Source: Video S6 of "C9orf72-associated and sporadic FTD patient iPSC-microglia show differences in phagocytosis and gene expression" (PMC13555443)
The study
The authors make microglia (iMG) from induced pluripotent stem cells of healthy donors, sporadic behavioural variant frontotemporal dementia patients and patients carrying the C9orf72 repeat expansion, and compare their pathology, function and gene expression.

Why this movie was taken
It is one of a series of phagocytosis assays, one per donor line with and without prior serum starvation. This one is probably healthy control line Con_3 after 24 h in serum-free medium; line and starvation are unsure. Cells in a 96-well plate were given zymosan particles carrying a pH-sensitive dye (red/orange; brighter in acidic surroundings) in serum-free medium. Single panel: brightfield (grey) with red fluorescence overlaid, IncuCyte S3, 20x objective, one image every 30 min, clock 0 to 7 h. Scale bar 200 µm; field 0.53 x 0.40 mm.

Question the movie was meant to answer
Do the cells take up the particles, over what time, and does the appearance or behaviour of the cells change?

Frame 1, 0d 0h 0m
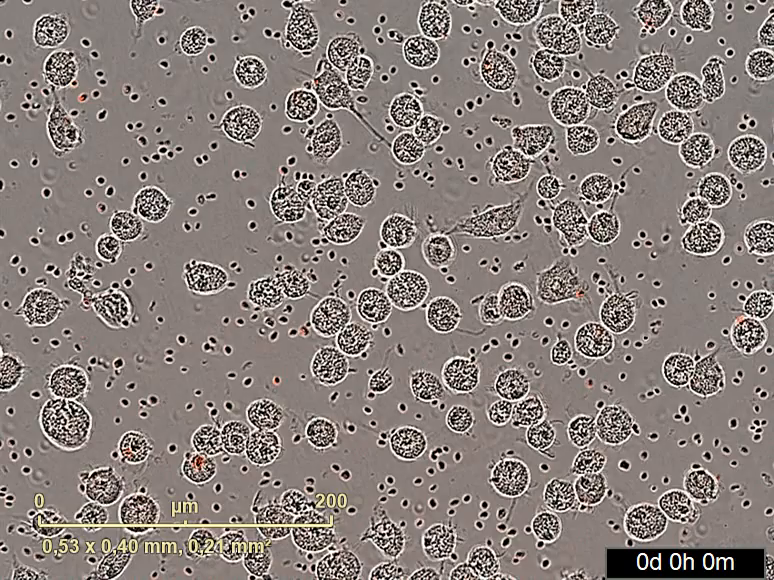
These human iPSC-derived microglia are phagocytes, here offered zymosan, the β-glucan- and mannan-rich wall of yeast. In macrophages and microglia generally, Dectin-1, TLR2 and complement receptor 3 recognise such particles. Actin then drives the membrane around them, and the sealed phagosome is acidified by proton-pumping V-ATPase as it fuses with endosomes and lysosomes. The pH-sensitive dye therefore reports arrival in an acidic compartment rather than mere contact, so its signal should lag behind engulfment. The assay asks how quickly this line, probably a healthy control after serum starvation, captures and acidifies its prey, and whether feeding changes the cells.

At the first image, the population has barely begun. Hundreds of particles a few micrometres across lie dark and free between the cells, in near-neutral medium. Most microglia are rounded, about 20–35 µm wide and granular, many with fine spikes, probably filopodia or retraction fibres. A minority are spread or polarised, one with a long process. Rounding could reflect weak adhesion, starvation or recent handling; one frame cannot separate these. A few cells already carry small dye-positive spots, probably from uptake before imaging started, but some apparently free particles also glow faintly, so weak signal alone does not prove ingestion.

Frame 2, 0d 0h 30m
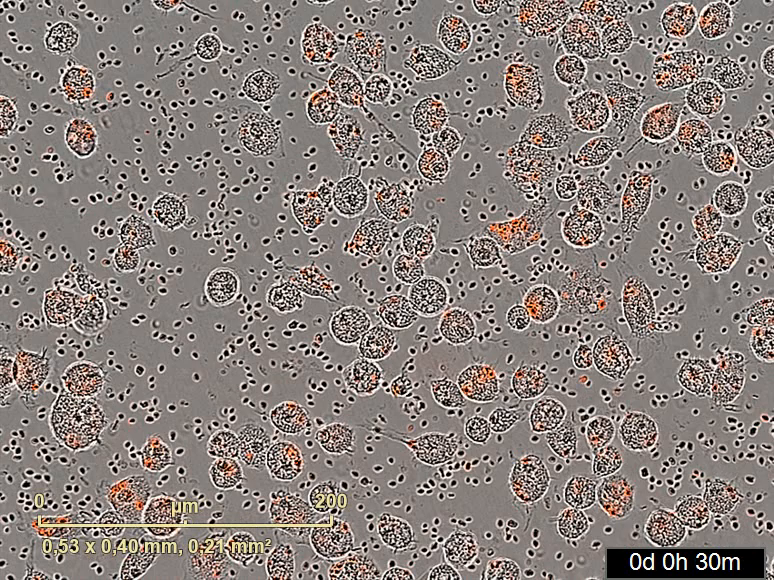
Within half an hour most of these microglia have engulfed zymosan and begun acidifying it. Dye signal now fills spots and patches in most cell bodies, about two thirds or more compared with fewer than one in ten at the start, while nearly all particles between the cells stay dark. That contrast strengthens the reading that the signal marks acidic phagosomes rather than contact; in mouse macrophages too, pH-sensitive particles light up only once inside the cell (PMC5012892). Closure and proton pumping therefore took 30 minutes or less in most labelled cells, though some particles may have been bound before the first image, because the delay since prey was added is unknown. Without serum to supply complement, uptake probably relies mainly on direct recognition, for example by Dectin-1.

Cells differ in load: an already spread, polarised cell is among the brightest, whereas some round neighbours remain dark. The signal often gathers on one side of a cell, perhaps where particles entered or where phagosomes are collecting.

More cells are now elongated or flattened, with fringes of fine processes, so adhesion and actin remodelling probably accompany feeding. Free particles become more numerous despite uptake, most likely because zymosan is still settling; prey is not yet limiting.

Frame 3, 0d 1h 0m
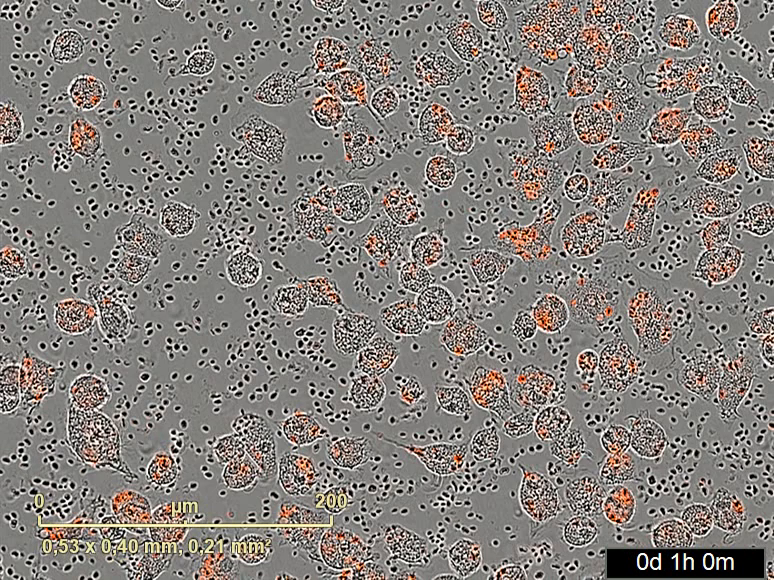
The microglia keep adding acidified phagosomes, and more of them are now flattening onto the substrate. Dye signal rises in many cells that were only speckled at 30 minutes, so continued uptake, further acidification of earlier phagosomes, or both are at work; total brightness cannot separate them. In the bright polarised cell the signal resolves into a packed cluster of particle-sized spots, as expected for many separate phagosomes.

Signal patches mostly stay on the same side of their cells, and one very flat cell still holds a few bright phagosomes near its margin. Acidification there evidently did not require gathering near the nucleus.

Several round cells have become angular or drawn out, including a large one now tapering into a tail. Integrin adhesion and actin-driven protrusion probably underlie this, though recovery from handling could contribute. A few still-round cells show almost no signal, while free prey remains plentiful, so their delay is probably cell-intrinsic.

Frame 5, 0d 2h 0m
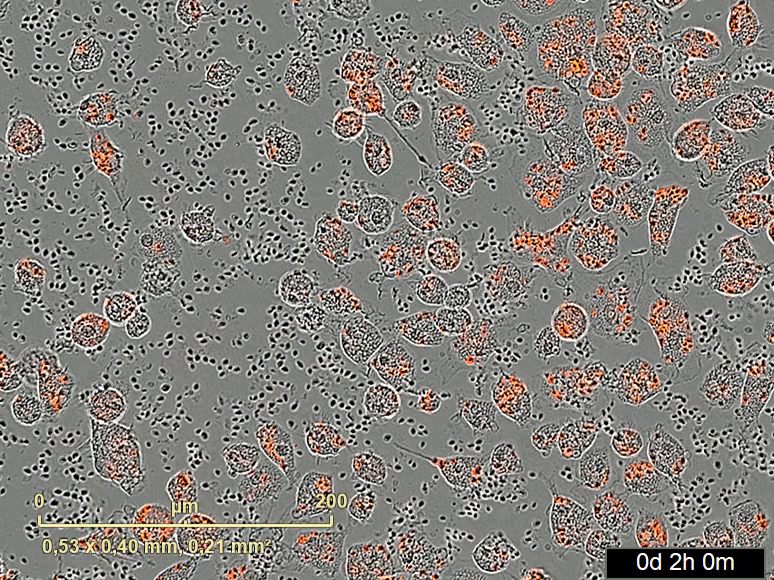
The microglia are now eating faster than zymosan arrives, at least where they are crowded. Bare substrate opens between the dense group of cells, with the leftover particles in small clumps, while the sparsely populated side still holds scattered prey. Prey is therefore becoming locally limiting. The clumping may come from moving cells sweeping particles together, or from particles sticking to one another.

Acidified cargo still accumulates. A small round cell near the polarised cell, weakly labelled at 1 h, now carries many dye-positive phagosomes, so at least some slow starters were delayed rather than incapable. The very flat cell also has more of them, distributed through its body. A few round cells remain almost unlabelled.

Shape change runs both ways: one loaded round cell has elongated and drawn out a tail, whereas the large tailed cell has broadened and largely lost its taper. Thin sheets now fringe several fed cells. This probably reflects actin-driven protrusion and retraction during local searching, not one-way spreading.

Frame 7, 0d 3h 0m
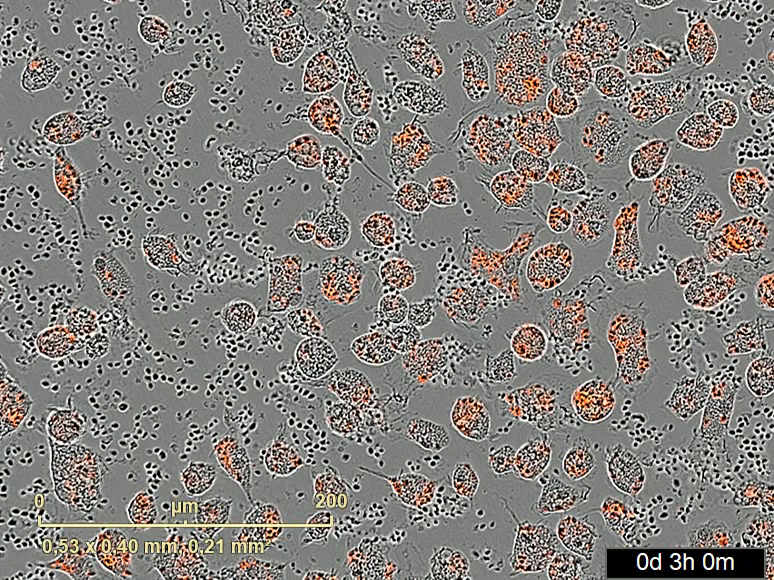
The microglia have probably moved from a rapid first meal to slower net loading and sorting of their cargo. Overall dye signal no longer rises: it stays at or slightly below its 2 h level, although free prey around the crowded cells keeps falling. The signal now separates into more distinct particle-sized spots, as expected for individual acidified phagosomes, though focus also changes between images. In the wedge-shaped cell among the crowded group, acidic spots that sat mainly at its two ends now also line its side, by phagosome transport, new uptake, or both. A large round cell nearby holds most of its acidified cargo around its rim.

Zymosan clumps increasingly sit against cell margins. The very flat cell has a dark cluster at its edge while its own phagosomes glow, again showing that contact alone does not activate the dye. This favours cells gathering prey, probably with thin sheets and processes, over particles simply sticking together.

Several fed cells lengthen or extend fringes, while others stay round and a few remain almost unlabelled. With scattered prey still present on the sparse side, the slowing probably reflects local access or cell capacity.

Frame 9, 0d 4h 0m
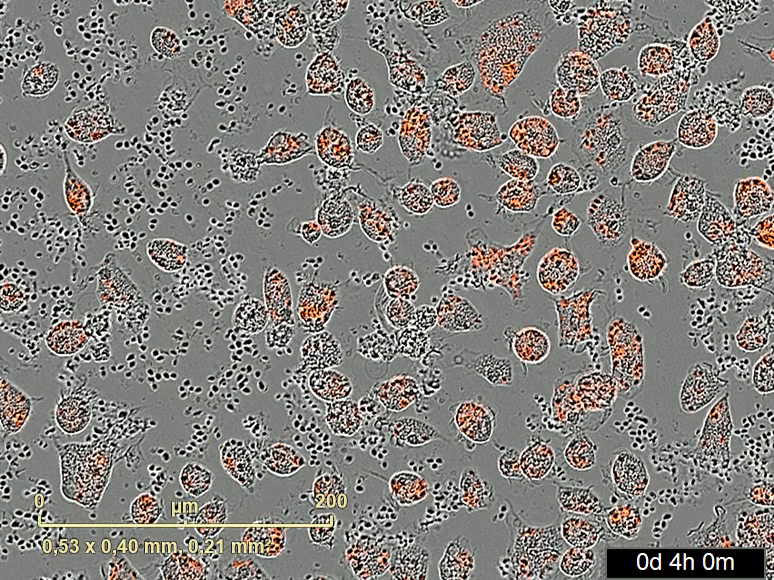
The microglia now spend more effort reshaping and moving than adding acidic cargo. Overall dye signal changes little, so uptake and acidification have probably slowed, though continued feeding could be masked by dye fading or falling phagosome acidity.

The wedge-shaped cell shortens to a triangle, then rounds up, with a small knob at one pole and thin fibres at the other. Its phagosomes pack together, so its brighter look need not mean new uptake. The row of about a dozen dark particles at its base falls to about four, probably eaten or carried off. Actomyosin contraction with release of adhesions would explain the rounding. The very flat cell likewise pulls in its margin and becomes rectangular.

The cell with the long process does not withdraw it: the body shifts about 20 µm while the process thins to a faint thread, so its far end is probably still anchored. The polarised cell on the sparse side loses its lower tail and now tapers the opposite way.

In the crowded group, the large loaded cell narrows, with its phagosomes clustered toward both ends. Two loaded neighbours come to overlap, though fusion cannot be judged. Rounding here looks like part of a motile cycle rather than death, since the cells stay intact and retain acidic cargo.

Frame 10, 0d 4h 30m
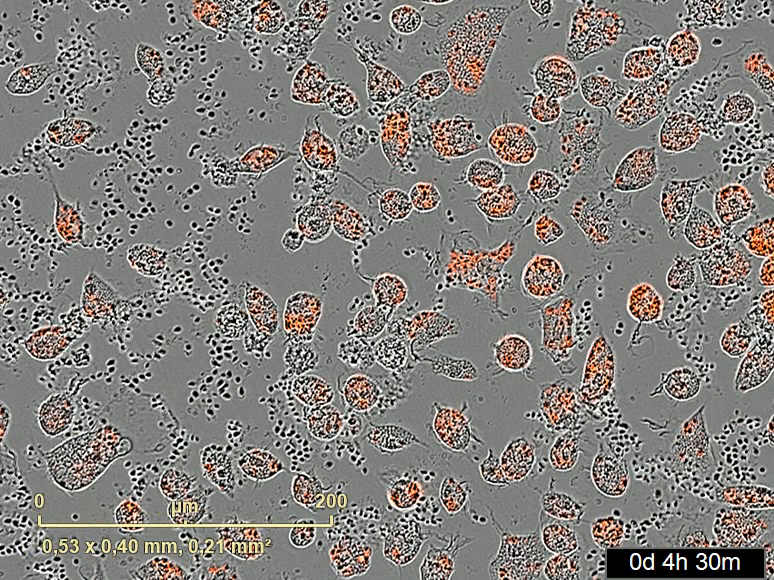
The microglia remain in a migratory, reshaping phase, with little net gain in acidic cargo. The loaded cell that rounded up from a wedge has moved about 30 µm, roughly a body width, relative to its neighbours. Its knob is gone, and a thin stalk now lies on the side toward which it travelled, where fibres were seen half an hour ago; these may include an anchored process along which the cell pulled itself. On the sparse side, the polarised cell has advanced about 15 µm with its broad end leading and its tail trailing, as expected for actin-driven protrusion with rear contraction.

Phagosomes travel with these cells and stay bright, so a heavy meal does not immobilise them. The large loaded cell of the crowded group tapers into a teardrop. Beside it one outline of the overlapping pair is no longer separate; one cell may have slid over another, or they may have fused. Elsewhere, a large flat cell narrows and extends a smooth lobe, while an angular one rounds up. The bright, spread cell that was already polarised at the start barely moves and keeps its separate phagosome clusters. Plentiful uneaten zymosan on the sparse side still argues against overall prey exhaustion.

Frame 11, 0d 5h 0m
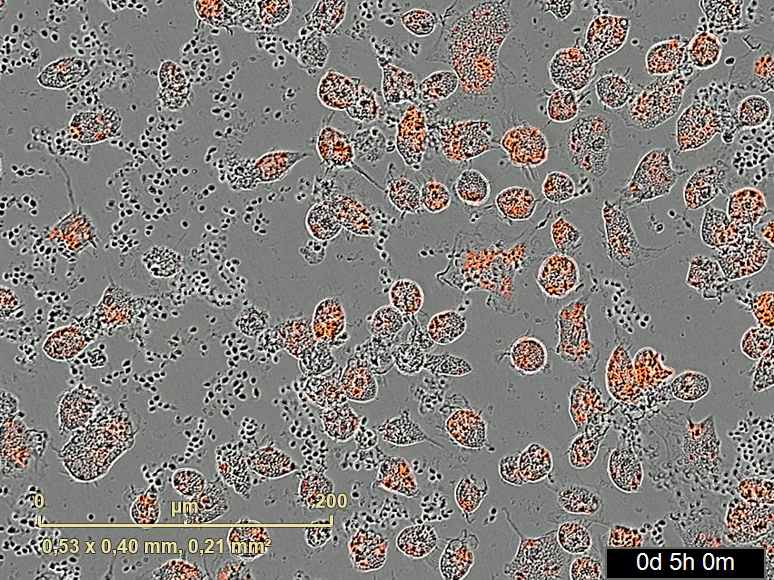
The microglia are now mostly relocating and gathering around remaining zymosan, with no clear gain in overall acidic cargo. The heavily loaded round cell travels about 45 µm in 30 minutes, faster than before, toward the side where its stalk pointed, and now abuts the teardrop cell. This strengthens the view that the stalk was a leading, anchored process rather than a tail. The stalk is no longer visible, and a new pointed protrusion faces another neighbour.

These cells border a dark mass of prey and thin processes, while many particles along the mover's former flank are gone. It probably ate some and dragged others, but the 30-minute gap hides which. A small unlabelled cluster beside the rectangular cell also shifts roughly 20 µm without lighting up, so displacement can mimic clearance.

Elsewhere, a flat cell narrows but keeps a thin sheet at one end, the sparse-side polarised cell spreads out, and the large lobed cell retracts its lobe. Their acidic phagosomes persist throughout, so remodelling still looks like active motility, not collapse.

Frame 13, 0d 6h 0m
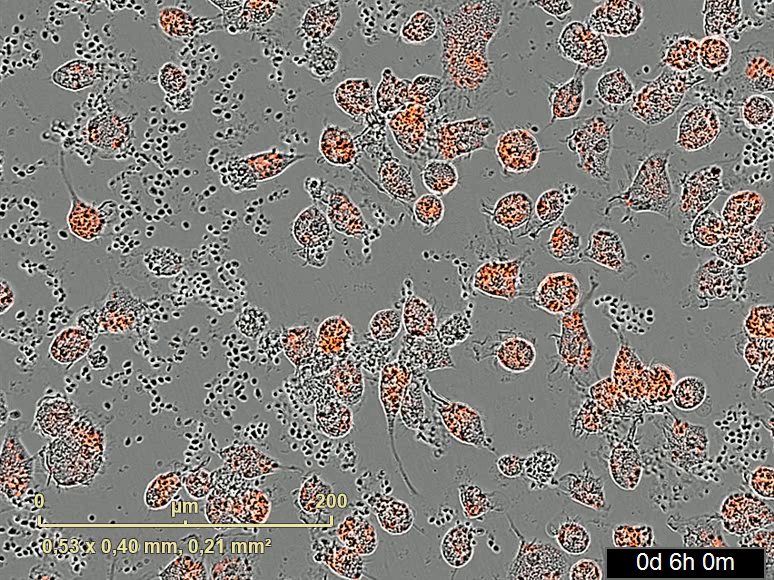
The microglia keep relocating and gathering prey together, and even the broadly spread cell that was polarised from the start proves able to reverse its spreading. After staying spread for the first half-hour, it contracts within the next into a compact body, leaving thin fibres where its margin had been. Its dispersed phagosomes crowd together, so its stronger local dye signal need not mean new uptake. Actomyosin contraction and adhesion release probably drive this. The spread, sparse-side cell also compacts but keeps its long process.

In the crowded group, a loaded cell moves about 35 µm in the first half-hour and nearly as far in the second, toward a prey-rich cluster. Its roughly 50 µm tail reaches back to where it started, so here the process is a trailing one, probably held by rear adhesions. Nearby, another loaded cell extends a branched process as a small prey clump beside it largely disappears, probably eaten or dragged away. The isolated clump beside the rectangular cell stays dark, and loaded cells crowd tighter around the teardrop cell.

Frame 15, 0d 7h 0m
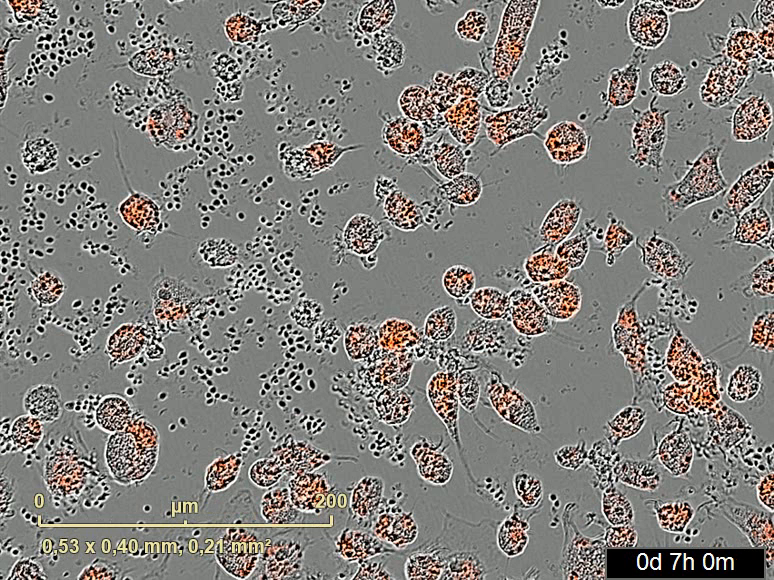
The microglia are now gathering with one another more than adding acidic cargo. In the open area beside the rectangular cell's neighbours, loaded cells that were separate at 6 h form a touching chain. Two cells first linked by thin processes close their gap within half an hour, then stay put while others arrive. Relative to the shifted field, one small round cell travels about 30 µm in each half-hour, and another moves roughly 45 µm in all. A third moves fast and then slows, trailing fine fibres that are probably adhesions left behind.

The second arrival brings a dark zymosan clump with it, clearer support that cells drag prey. Shared prey, secreted attractants or direct process contact could draw the cells together; the movie cannot separate these.

Elsewhere, a large flat cell narrows into a smooth column. Over seven hours, then, feeding was fast early, followed by active remodelling and migration with acidic cargo retained. Dark prey persists on the sparse side, so its supply never ran out overall.

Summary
These iPSC-derived microglia capture zymosan and seal it into phagosomes that acidify. The dye reports that last step, so dark particles touching cells are not yet counted. At 0 h most cells are round and almost unlabelled among free prey. By 30 min most bodies contain acidic cargo, and by 1 h the load is about twice as great and more cells flatten or elongate. At 2 h bare substrate opens around the crowded cells, so capture and gathering there outpace the arrival of settling particles. From 2 h the overall signal fluctuates without a clear rise, although free prey keeps falling. Net loading has probably slowed, though dye fading, focus or changing phagosome pH could hide continued feeding.

From about 3 h the cells mostly reshape and move. They extend and withdraw processes, spread and contract again, probably through actin protrusion, actomyosin contraction and adhesion turnover. Loaded cells travel up to about 45 µm in 30 min without losing cargo. They gather around remaining prey by 5 h and form touching chains by 7 h. Zymosan persists on the sparse side throughout.

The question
The movie clearly shows that the cells take up zymosan: dye-positive, particle-sized spots fill most bodies by 30 min to 1 h, while most free particles stay dark. It answers timing partly. The main rise comes within the first two hours and a plateau follows, but 30-min intervals miss individual engulfments, and dye brightness mixes uptake with acidification. Two neighbouring movies of the series, whose lines are not certain, behave differently: signal rises until about 3 h, covers roughly 15–25% of cell area against about 4–6% here, and free prey is almost gone by 4 h. If the display scale is the same, these cells are comparatively poor feeders, or their phagosomes acidify less. Appearance and behaviour clearly change: compare mostly round cells at 0 h with flattened, tailed and clustered cells at 1, 4, 5 and 7 h. Whether feeding causes this is unresolved, since no particle-free control is shown. One line alone cannot reveal effects of disease or starvation.

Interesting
1. Cells collect and carry zymosan before acidifying it. Dark clumps sit at cell margins, and one travels with a migrating cell between 6 and 7 h. This could mean that binding outpaces engulfment, or that large clumps resist closure. I am fairly confident of the carrying, less of the cause. Test: two-colour zymosan (pH-insensitive plus pH-sensitive), imaged every minute, with Dectin-1 blockade.

2. Loaded cells converge into chains late, between 6 and 7 h. Shared prey, secreted attractants or contact through processes could draw them together. Clustering is clear locally; attraction beyond chance is uncertain. Test: track cells against randomised paths, remove prey after loading, and block candidate chemokine or purinergic receptors such as P2Y12.

3. Loading stops rising by 2 h with prey left over, neighbouring cells differ greatly in acidic load, and a few stay almost unlabelled although prey is near. This could reflect maturation, receptor level, limited capacity or poor acidification. The difference is clear; its cause is unknown. Test: sort by load for RNA sequencing and surface Dectin-1, and count total particles with a pH-insensitive label.

